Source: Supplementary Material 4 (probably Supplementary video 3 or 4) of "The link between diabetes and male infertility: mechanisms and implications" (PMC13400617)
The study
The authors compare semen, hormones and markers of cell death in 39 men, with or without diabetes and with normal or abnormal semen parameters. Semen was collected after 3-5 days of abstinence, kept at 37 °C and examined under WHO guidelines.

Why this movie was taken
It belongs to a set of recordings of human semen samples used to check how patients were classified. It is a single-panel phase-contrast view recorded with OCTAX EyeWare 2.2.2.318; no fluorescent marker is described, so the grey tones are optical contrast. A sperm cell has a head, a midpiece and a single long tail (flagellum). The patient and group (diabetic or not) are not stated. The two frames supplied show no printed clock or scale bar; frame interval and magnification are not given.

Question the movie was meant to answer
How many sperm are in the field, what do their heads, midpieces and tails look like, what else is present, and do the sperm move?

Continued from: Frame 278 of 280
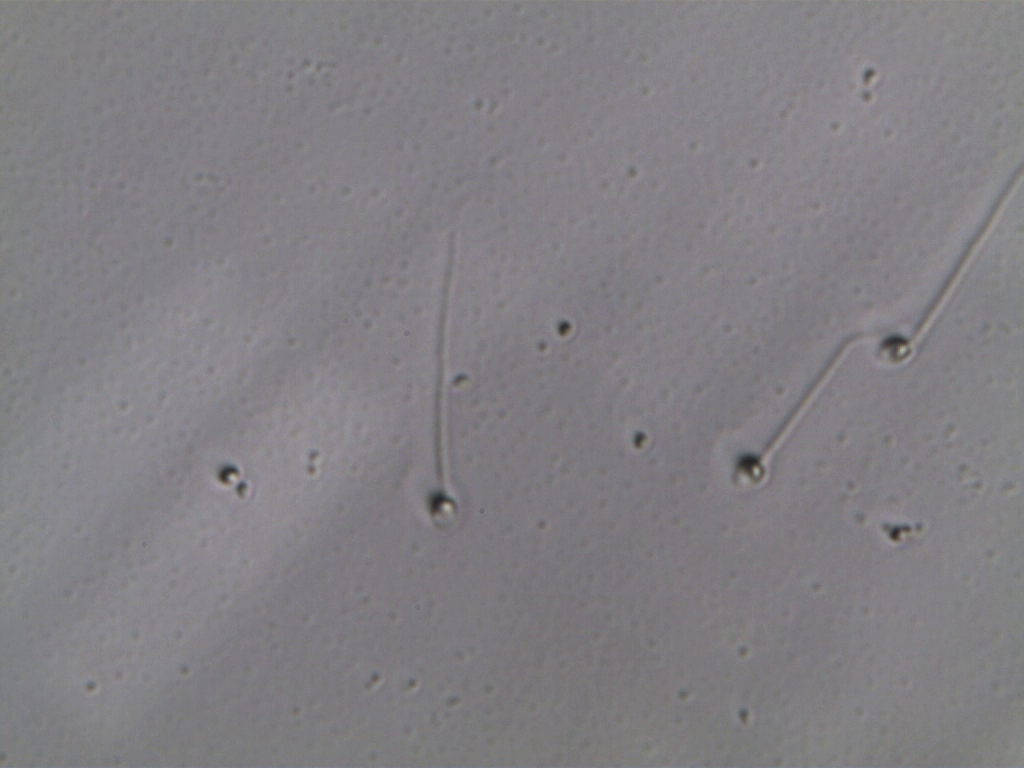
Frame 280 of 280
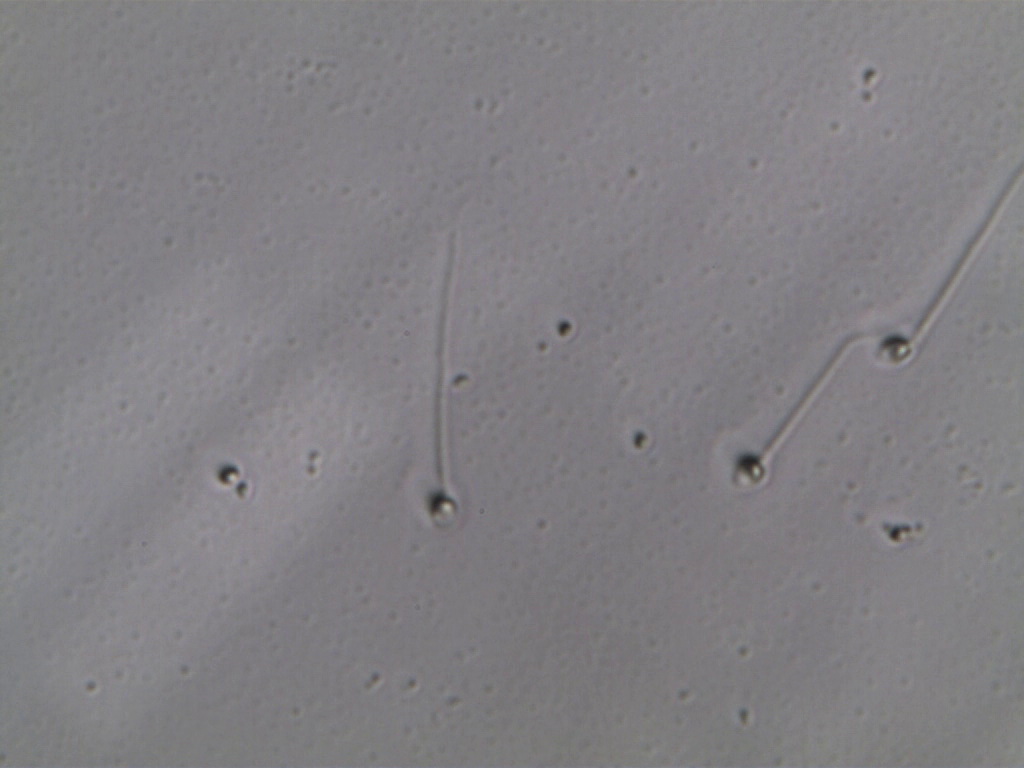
The three sperm do not change over these last two frame steps: heads, flagella, the fixed fold in the pair and the neighbouring granules all hold their places, so the movie ends without any sperm seen to swim or beat. So short a stretch adds little by itself, but it agrees with every earlier view in which the stage was at rest.

Across the movie, axonemal dynein produces no visible bending in any sperm that could be judged. Cells seen again after several stage moves kept their spacing, so they are stuck to the glass or held in a set film. The still granules cannot decide between these, since in a companion recording sperm swim among granules that also stay put, and dead or immotile cells that had settled and stuck would look the same. The stillness therefore cannot be read as the donor's motility or tied to diabetes. Most cells have a compact head and one long tail, and some tails are folded, but midpiece and acrosome defects remain unresolved. The uneven spread of sperm also prevents a reliable count from any one field.

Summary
Human sperm normally swim when axonemal dynein, fuelled by ATP from midpiece mitochondria and tail glycolysis, slides microtubules so that bends travel down the flagellum. None of the sperm that could be judged here shows such bending. Times are frame numbers, since the interval is unknown.

In frames 1-64, about ten sperm, then several more, keep their heads and tail curves fixed. By frame 80 further cells appear, some with sharply folded tails. At 121-143 the stage returns to sperm first seen at 58-74, and they have kept their spacing to within about a twentieth of a head length. Frames 149-166 show granules but no recognisable whole sperm. Three sperm viewed across 170-198 and one with a bent distal tail at 202-205 also show no beat. The last three stay unchanged with the stage at rest from 209 to 280.

Stage travel and focus cause all the apparent changes. The cells are stuck to the glass or held in a dried or gelled film. The still granules do not decide which, because in a companion recording from the study sperm swim two head lengths or more in nine frames among granules that also stay put. Death or dynein failure followed by sticking remains possible.

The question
The movie answers this partly. Number varies by field: about ten sperm heads in frame 1, seven with tails in frame 80, none recognisable at 149-166, and three at 280. Allowing for the cells seen twice, the overlapping fields of frames 1-143 hold about 21 different sperm with heads and tails, and the later fields add about seven; concentration cannot be derived. Most heads are compact and roughly oval or round, each with one long tail; some tails fold sharply (80, 102, 202, 280). Midpieces, acrosomes and fine head defects are unresolved. Granules, small tailless bodies and a few possible detached heads are also present; no clear leukocyte appears. No sperm moves, most clearly in frames 1-24 and 251-280 and in the return visit at 121-143, but the cause, and any link to diabetes, cannot be determined.

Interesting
1. Sharp, fixed tail folds occur both near the expected midpiece end (80, 102) and about four head lengths back (202, 280). In several of these cells a neighbour's flagellum or head lies at or beside the fold, so contact or drag during spreading is plausible; local structural weakness or osmotic stress is not excluded. The folds are certain, their cause is not. Compare fresh and spread aliquots under controlled osmolality, then use electron microscopy.

2. In several separate pairs one sperm's tail reaches another's head (1, 91, 121, 280), and at 91-92 one is seen to cross the head and rejoin the other flagellum. About five of the 21 sperm in the first area come within a head length of another head in this way, against three to four expected if aligned cells were scattered at random, so chance overlap suffices. Agglutination, perhaps by antisperm antibodies, is possible but unsupported. A mixed antiglobulin test and wet-mount inspection for clumps that persist in swimming cells would separate these.

3. Most tails trail the same way, yet cells and granules are now fixed. Flow during preparation, followed by sticking, drying or gelling, is probable; I am moderately confident. Record a fresh 37 °C mount from loading onward, noting frame rate, and add a vitality stain. Known motile sperm added to the same drop would test the medium: if they swim past the still cells, it is liquid and the cause lies in the cells or their attachment.

